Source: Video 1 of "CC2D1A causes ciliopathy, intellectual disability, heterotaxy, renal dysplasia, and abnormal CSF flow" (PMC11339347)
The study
The authors report patients with variants in CC2D1A and examine what the gene does, using Xenopus tropicalis embryos edited with CRISPR/Cas9, Drosophila and patient fibroblasts. The Xenopus epidermis carries multiciliated cells, whose beating cilia can move fluid along the embryo surface.

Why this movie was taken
To look at fluid over the epidermis of living, unhatched embryos at stage 28–30. Left panel: control. Right panel: cc2d1a CRISPR embryo, labelled CC2D1A-G0 (generation 0, the injected animals themselves). For this experiment the text describes injecting one cell at the two-cell stage, to deplete the gene on one side; which guide RNA was used is not stated. Imaging is optical coherence tomography (OCT), a greyscale cross-section based on scattered light, with no fluorescent marker. Labels mark head, tail and vitelline membrane; the bright specks are not labelled. Scale bars: 0.01 cm (left) and 0.1 mm (right), the same length. The caption gives 30 fps; a frame counter is printed, but no clock time.

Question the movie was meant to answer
What is the fluid movement along the epidermis like in the control and the cc2d1a CRISPR embryo, and does it differ between them?

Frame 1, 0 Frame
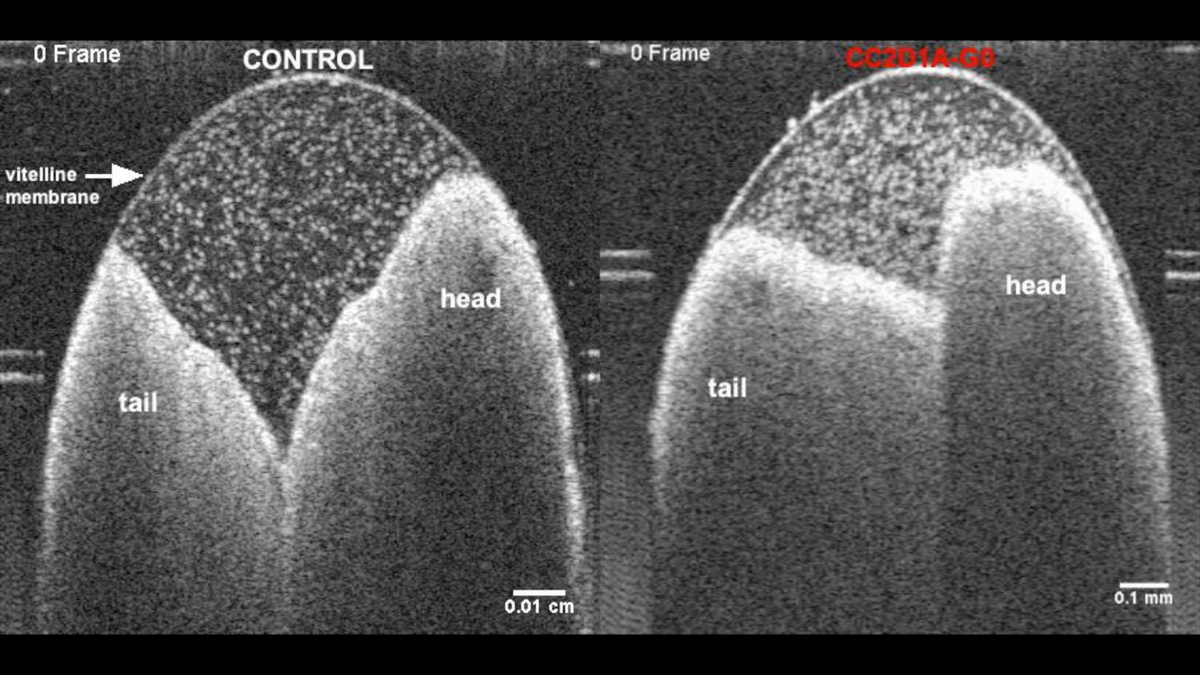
Each embryo lies curled inside its vitelline membrane, so the head and tail epidermis enclose a sealed pocket of perivitelline fluid. In Xenopus generally, multiciliated cells scattered through the epidermis at this stage each carry a hundred or more motile cilia. Their basal bodies share a polarity, so their beats add up to a roughly head-to-tail current along the skin. In a closed pocket, fluid driven along the skin has to return through the interior, so working cilia should stir the whole space. The experiment asks whether losing cc2d1a weakens that drive, whether through fewer, shorter, misoriented or poorly beating cilia. OCT at this scale resolves none of these, so the fluid is the readout.

Both pockets are filled with scattering specks, probably particles suspended in the fluid that can act as natural flow tracers. They reach down to the epidermis and deep into the control's head–tail cleft, while the CRISPR embryo encloses a shallower pocket above a gently sloping tail surface. One instant cannot show whether either fluid is moving. That difference in shape could itself alter circulation, and because the editing is mosaic and aimed at one side, some of the skin bordering the fluid may still have functional cilia.

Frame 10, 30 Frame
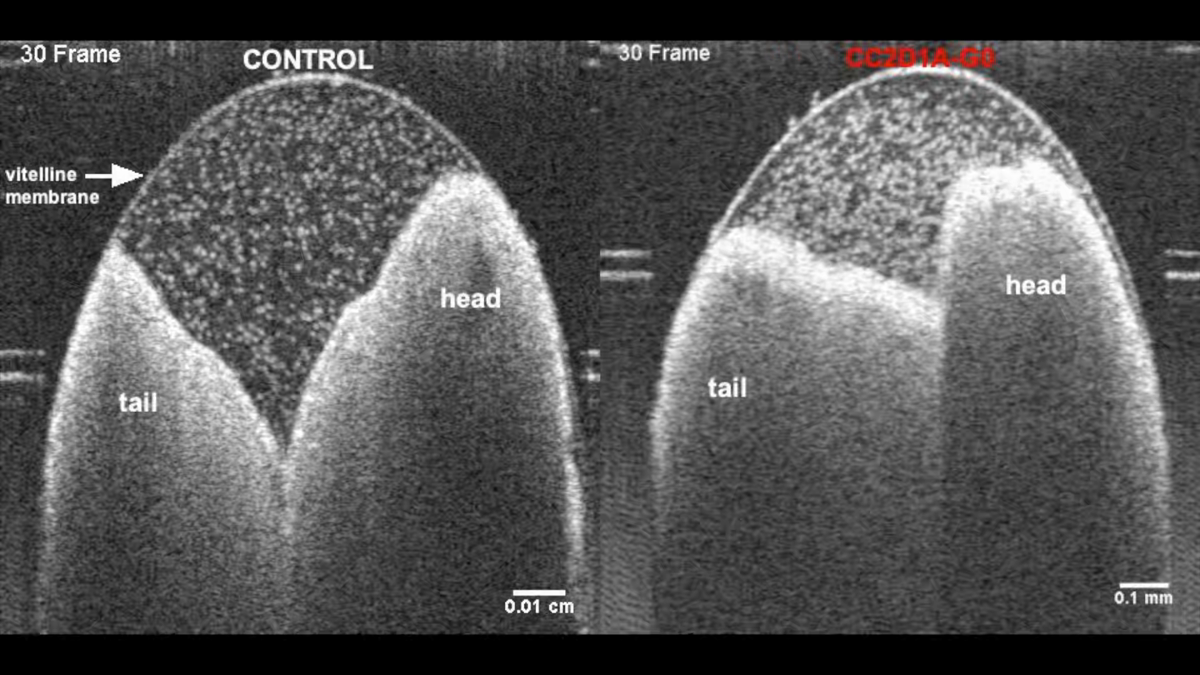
The control's perivitelline fluid circulates in one closed, ordered loop while the embryo stays still. Particles run down the head skin into the cleft at about 150 µm/s near its base, back out along the tail skin at about 200 µm/s, and across beneath the vitelline membrane from tail to head at about 50 µm/s, taking 30 fps as real time. Along the skin this is a head-to-tail current with its return through the open pocket, as expected if epidermal cilia push fluid tailward; an anterior-to-posterior skin flow is known in Xenopus (PMC7616087). The fastest fluid lies beside the tail skin and the slower return beside the passive membrane, which points to the skin as the pump, though no cilia are resolved.

The CRISPR embryo's fluid is nearly stationary. Its particles keep their places from view to view under the membrane's apex and around the head, creeping at no more than about 2 µm/s, and only those above the middle of the tail skin drift away from it at about 7 µm/s. Lost or weakened ciliary drive fits, but so would thicker fluid.

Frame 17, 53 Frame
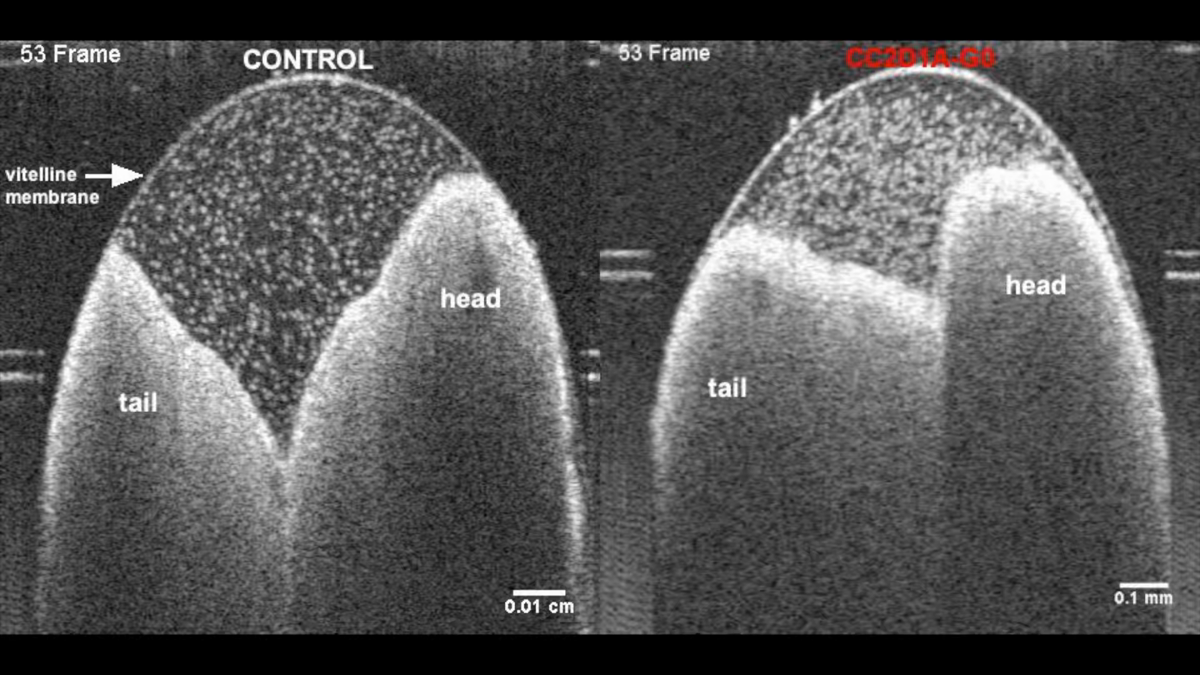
The control's skin-driven circulation continues at the same pace: about 200 µm/s outward along the tail skin, 150 µm/s down into the base of the cleft and 50 µm/s from tail to head beneath the membrane. Diffusion cannot do this, since micron-sized particles would wander only about a micrometre in this interval, far less than their spacing of roughly 20 µm. An ordered, steady loop in a pocket this viscous needs a pump that never pauses, and many cilia beating asynchronously would provide one.

A loose cluster midway down the pocket, toward the head, lingers through several views and only slowly changes shape. It sits in the slow centre of the loop, between the tail-to-head return above and the stream descending along the head skin.

The CRISPR embryo's particles again hold their positions over the head and under the membrane's apex. Fluid above the mid-tail skin keeps creeping away from the skin at about 7–8 µm/s, some twenty-five times slower than the control's tail-side stream. Particles that stay recognisable this long also argue against hidden flow across the section.

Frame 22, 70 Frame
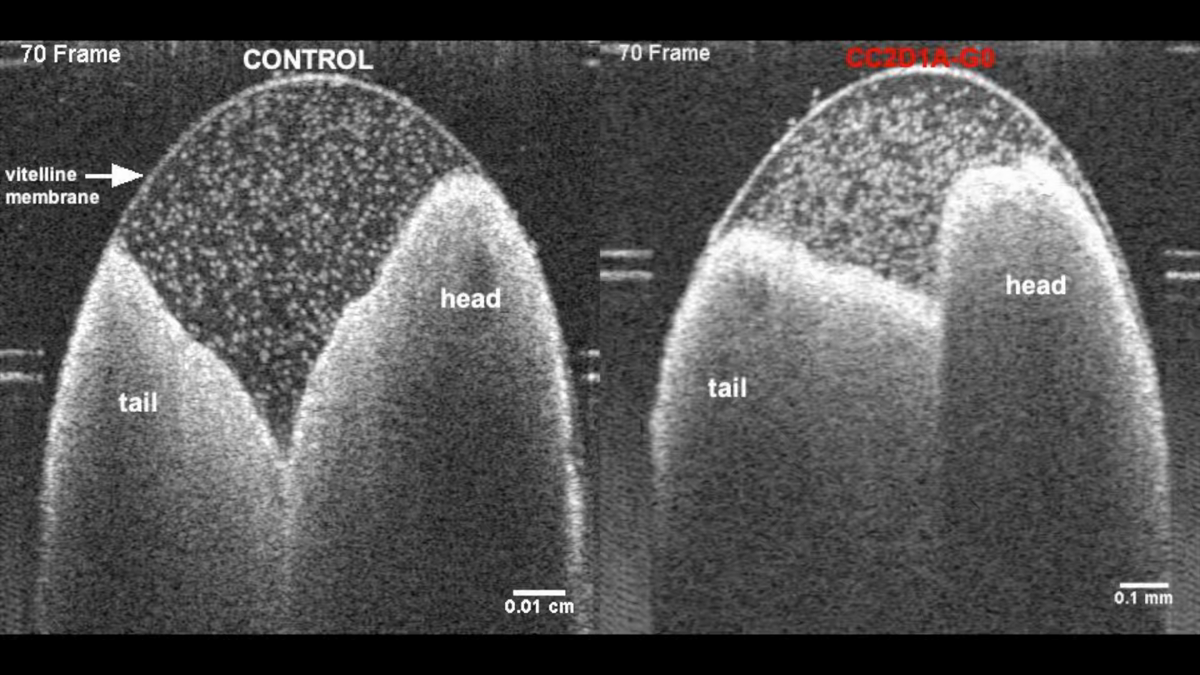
The control's circulation reaches deep into the cleft: fluid travels down the head skin, passes tailward near the base at about 125 µm/s and leaves along the tail skin at about 200 µm/s. This narrow space is therefore flushed continuously rather than left stagnant. A particle-poor patch that opens just above the base and then partly fills lies on the descending stream, so it is probably a sparse parcel of fluid being carried through. The loose cluster in the slow centre stretches and loosens as it is drawn toward the head-side stream, as expected where neighbouring layers slide past one another.

The CRISPR embryo's particles still keep their arrangement, apart from the slow drift off the mid-tail skin, which turns toward the tail as it rises and stays below 10 µm/s. The particle pattern over the head jiggles only by fractions of a micrometre to a micrometre or so, which suggests small shifts of the section. The difference between these two embryos is now large, but its cause cannot be read from the fluid.

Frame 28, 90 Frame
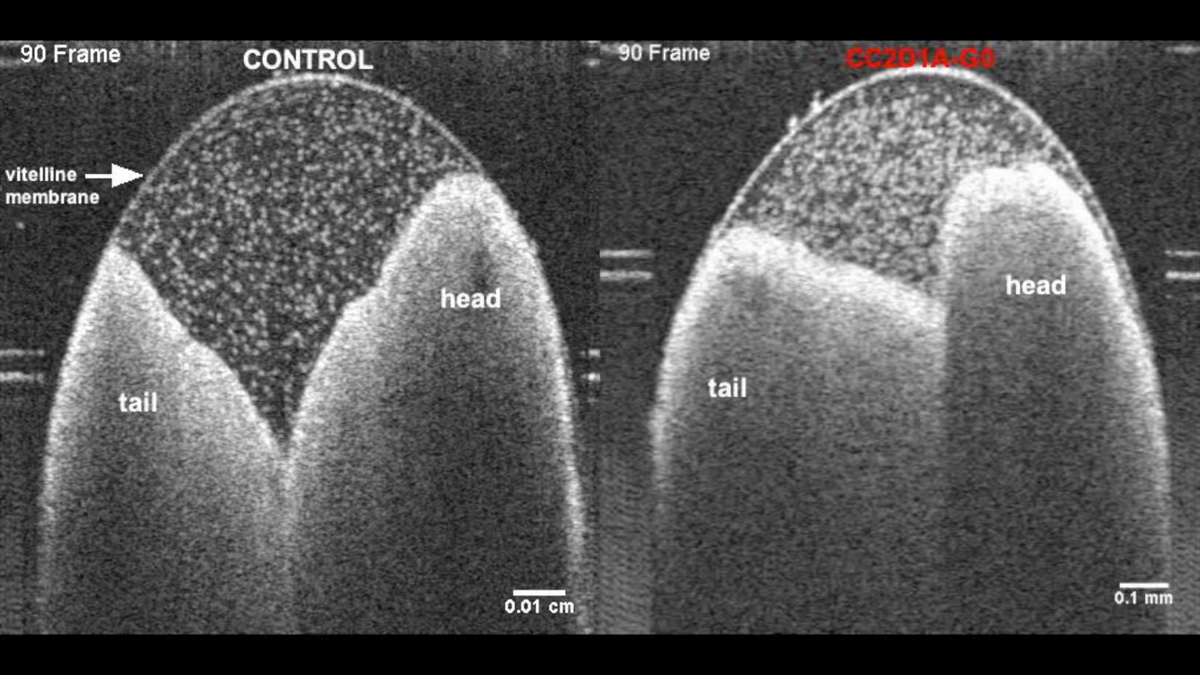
The control's epidermis keeps the same closed current going, about 205 µm/s outward along the tail skin and 140 µm/s into the base of the cleft, while the tissue outlines hold still. A dim strip about 20 µm wide tends to recur down the middle of the cleft. It continues upward into the open pocket, where tail-to-head flow crosses it within a fraction of a second. Particles could not stay absent from a strip that fluid crosses so quickly, so loss of light along that line is the likelier explanation than a real gap between the opposing streams. The two streams do nonetheless meet near there, descending on the head side and rising on the tail side around a slow centre.

In the CRISPR embryo, particles under the membrane's apex and over the head remain in place, and those above the mid-tail skin creep outward at under 10 µm/s. Since the same particles persist from view to view, fast flow across the section can be set aside.

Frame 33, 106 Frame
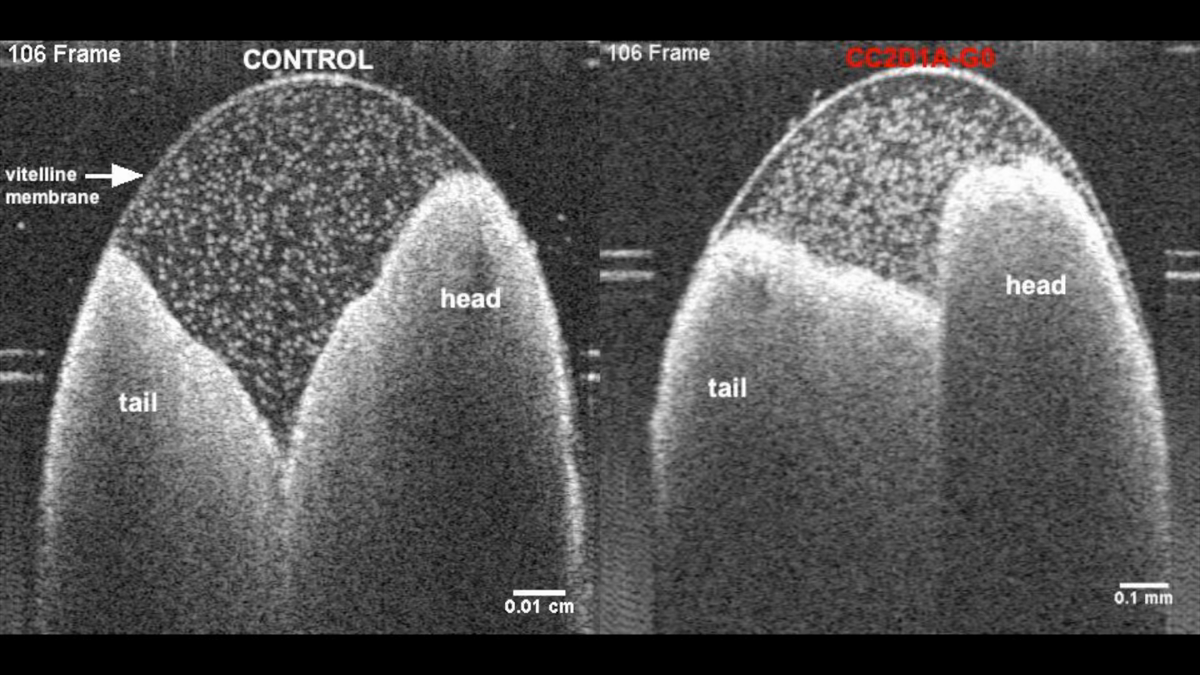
The control's circulation is unchanged in route and pace, with about 200 µm/s along the tail skin, 140 µm/s into the cleft base and 54 µm/s beneath the membrane. Particles nearer the tail look briefly elongated and lined up along its skin. They lie in the fastest stream, which moves several micrometres during each thirtieth of a second, so smearing along the flow is a reasonable explanation, although blended scans could add to it. The direction there comes from particle displacement, not from the smears: outward from the cleft toward the tail tip. The dim strip in the cleft weakens from view to view but remains on average, as a partial shadow crossed by moving particles would.

The CRISPR embryo shows one small sideways jump, of a micrometre or two, shared by its head outline and its particles. That is a shift of the section or embryo rather than flow. Otherwise the particles keep their places, with only slow drift above the mid-tail skin, so brisk circulation is absent in this section.

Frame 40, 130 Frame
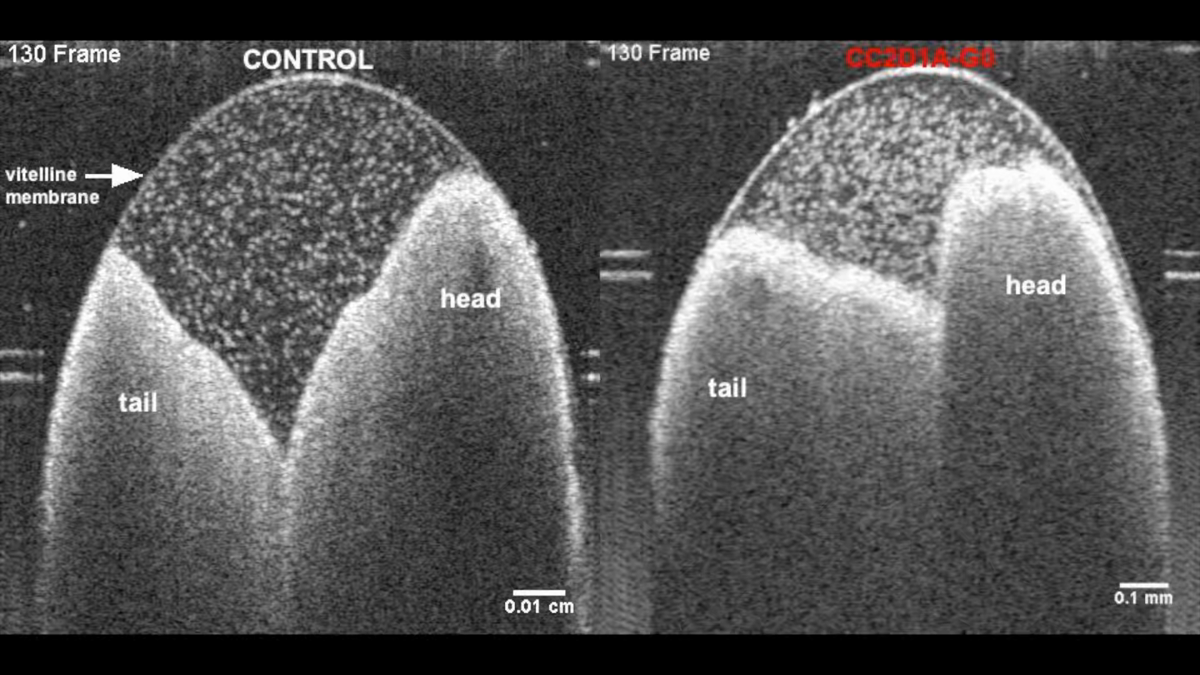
The control's skin keeps pumping without a change of pace: fluid leaves the cleft along the tail skin at about 210 µm/s, turns beneath the membrane toward the head at nearly 60 µm/s, and descends along the head skin into the cleft base at about 170 µm/s. Particles that look drawn out beside the lower tail skin, and sideways in the open pocket, are stretched along these measured directions. They therefore fit a loop that follows both skins and returns across the pocket. At the membrane, which carries no cilia, the fluid is slowest, and speed rises with depth below it, as in a return flow dragged against a still wall.

The CRISPR embryo's particles remain in place over the head and under the apex, moving less than about 5 µm/s even with small section shifts included. The fluid above the mid-tail skin drifts outward at up to 10 µm/s. Its head outline shifts by under a micrometre, too little to hide a current like the control's.

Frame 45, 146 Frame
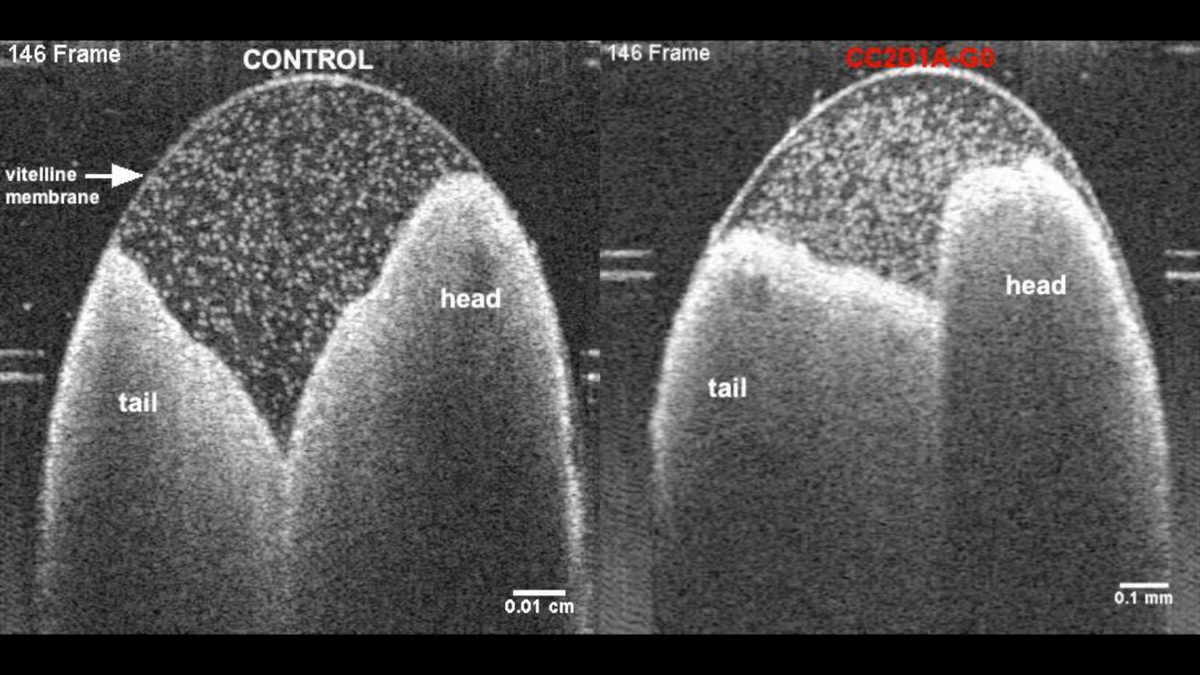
The control's circulation holds steady, about 200 µm/s along the tail skin, 134 µm/s near the base of the cleft and just over 50 µm/s beneath the membrane. The base of the cleft looks particle-poor late in the interval and then begins to refill. Because fluid keeps descending the head skin and leaving along the tail skin at constant speed, a sparse parcel passing through is enough to explain this, together with the weak signal at that depth. Such through-flow means that even the narrowest part of the space between head and tail is renewed within seconds.

The CRISPR embryo is especially still here: particles under the apex and around the head move less than 2 µm/s, about the limit set by section jitter. Above the mid-tail skin the fluid creeps away from the skin at about 8 µm/s, so some weak drive remains, perhaps from unedited or partly functional cells, although other slow driving forces are possible. The difference in flow between the two embryos is therefore measurable, though unexplained.

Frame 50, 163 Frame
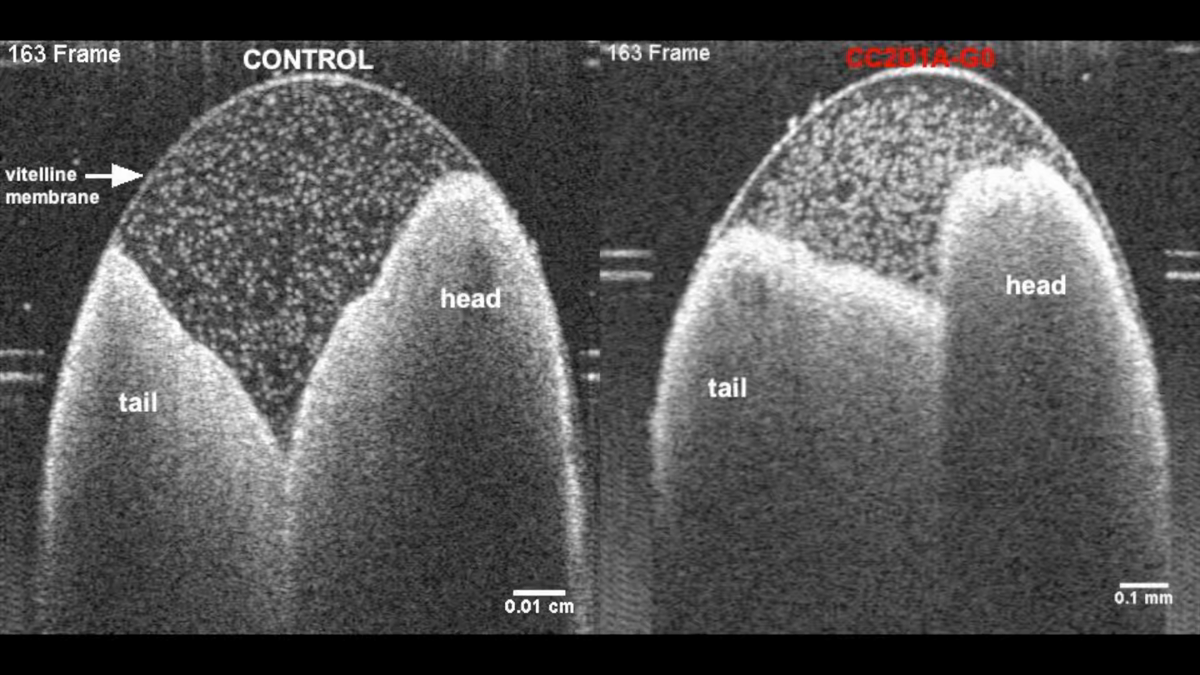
The control's epidermis maintains the loop at an unchanged pace, with about 225 µm/s outward along the tail skin and 130 µm/s into the base of the cleft. Sparse places in the cleft shift from view to view while the current through it stays constant, so they are unevenness in a moving suspension, added to the dim strip down the middle of the cleft.

In the CRISPR embryo a particle-poor margin some 40 µm deep lies beneath the membrane on the tail side and at the apex, where the control has particles closer to its membrane. The margin has been there since the start, and fluid beside it barely moves, so nothing visible would refill it. Weak mixing is the simplest reading, but earlier settling or a clear layer at the membrane could have formed it. Deeper particles keep their positions except above the mid-tail skin, where they drift away from the skin at about 9 µm/s. Flow is thus strongly reduced compared with the control, but not entirely lost.

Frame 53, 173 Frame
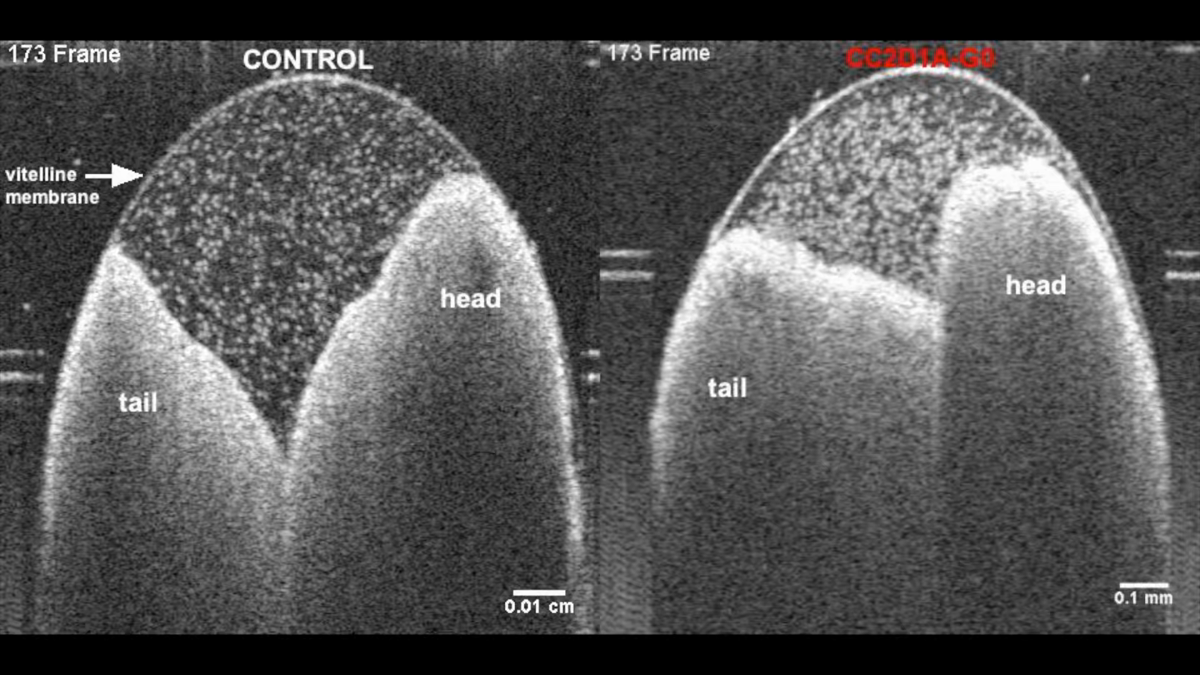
The control's epidermis keeps driving the fluid as before. Beside the tail skin the particle pattern moves by more than half its own spacing in three counted frames, which makes it unrecognisable by eye, but the displacement is coherent: about 190 µm/s toward the tail tip. Beneath the membrane the same fluid returns toward the head at about 54 µm/s and its particles remain recognisable. Flow over exposed Xenopus epidermis has been measured at about 400 µm/s (PMC8233316) and nearly 600 µm/s (PMC12155070), so a few hundred micrometres per second near the skin, slowed in a closed pocket, is plausible for cilia.

The CRISPR embryo's particle-poor margin beneath the tail-side membrane persists over nearly still fluid. Particle motion there stays at or below about 10 µm/s even above the mid-tail skin, and part of that is a small sideways or vertical shift shared by the whole pattern. Its fluid is not strictly motionless, but nothing like the control's current is present.

